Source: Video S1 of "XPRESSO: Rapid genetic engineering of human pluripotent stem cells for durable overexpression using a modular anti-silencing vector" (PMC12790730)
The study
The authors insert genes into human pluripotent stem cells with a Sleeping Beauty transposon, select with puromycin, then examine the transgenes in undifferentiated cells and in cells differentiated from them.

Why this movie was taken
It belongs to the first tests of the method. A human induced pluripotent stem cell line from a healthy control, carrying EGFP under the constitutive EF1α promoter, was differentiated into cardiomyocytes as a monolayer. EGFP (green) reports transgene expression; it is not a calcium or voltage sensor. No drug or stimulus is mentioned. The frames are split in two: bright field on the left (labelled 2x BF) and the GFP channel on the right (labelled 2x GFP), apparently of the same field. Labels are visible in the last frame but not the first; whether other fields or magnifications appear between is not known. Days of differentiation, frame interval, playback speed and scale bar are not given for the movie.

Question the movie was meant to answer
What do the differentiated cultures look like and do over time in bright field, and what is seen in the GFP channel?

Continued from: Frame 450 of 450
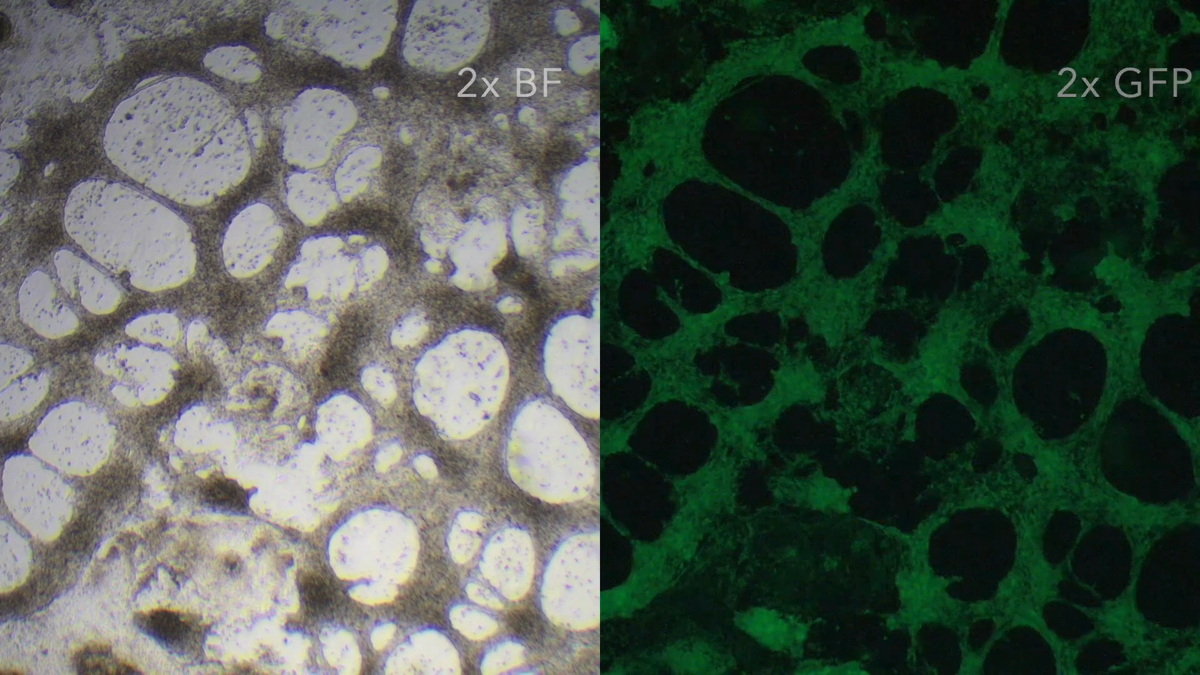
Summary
The differentiated culture is a connected meshwork of tissue strands around rounded, nearly cell-free openings, and it beats repeatedly. In bright field, the strand between the two large openings near the right edge is furthest out near frames 187, 223, 260, 296, 333, 370, 407 and 445, or one beat every 37 frames or so. Each time it slides out slowly and snaps back in about half the time, and the nearer opening widens by about 13%. Cardiomyocytes probably fire spontaneously and shorten as calcium rises. The quick inward stroke probably includes active shortening, and the slow outward one relaxation, a pull from neighbours, or both. Most of the meshwork takes part, in a repeated order: upper margin, opposite side, right-hand strand, lower meshwork. The openings recover after each beat, without visible tearing or fatigue. EGFP fills most of the meshwork at steady brightness. Its strands beat too, every 39 frames or so, so their timing drifts against bright field; the two clips were almost certainly recorded separately.

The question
The movie answers the question clearly at the level it asks. After a title card, which calls the cells EGFP-expressing cardiomyocytes in the differentiation plate, one field is shown from frame 168 to 450. In bright field, the cultures are dense strand networks that contract and relax: compare frame 168 or 352 (opening narrow) with 187 or 445 (opening wide). In the GFP channel, EGFP is widespread in the same network, with dimmer ragged patches, and the fluorescent strands move too (frames 196–205). Transgene expression and beating therefore coexist. The movie does not show which cells are cardiomyocytes, whether every cell expresses EGFP, or whether contraction is normal. Unknown playback speed rules out a beat rate. The beats change slightly over time, so they are not one looped beat.

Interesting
1. Regions make their quick strokes at different times. In bright field the lower opening closes about 16 frames after the upper margin jerks, but in the EGFP clip only about six, and the opposite side comes last. I am sure of the delays, not their cause. A shifting pacemaker, slow conduction, or mechanical pulling could explain them; in other sheets contraction can start at several sites and need not follow excitation [PMC7511828]. Voltage or calcium mapping together with motion, with and without a myosin inhibitor, would separate these.

2. Movement is largest at the lower right, about a third as large on the opposite side, and almost absent in the ragged lower-left area. That area may hold fewer cardiomyocytes, adhere more firmly or fail to conduct. I am sure of the unevenness, not its cause. Calcium imaging of the whole well, then troponin T staining, would help.

3. EGFP is persistently dim in ragged patches. Sparse or unhealthy cells, or partial silencing, could explain this. I am confident in the pattern but cannot choose a cause. Nuclear, viability and troponin T staining, with EGFP measured per cell, would test cell number and health; transgene copy number and promoter methylation in sorted dim and bright cells would test silencing.

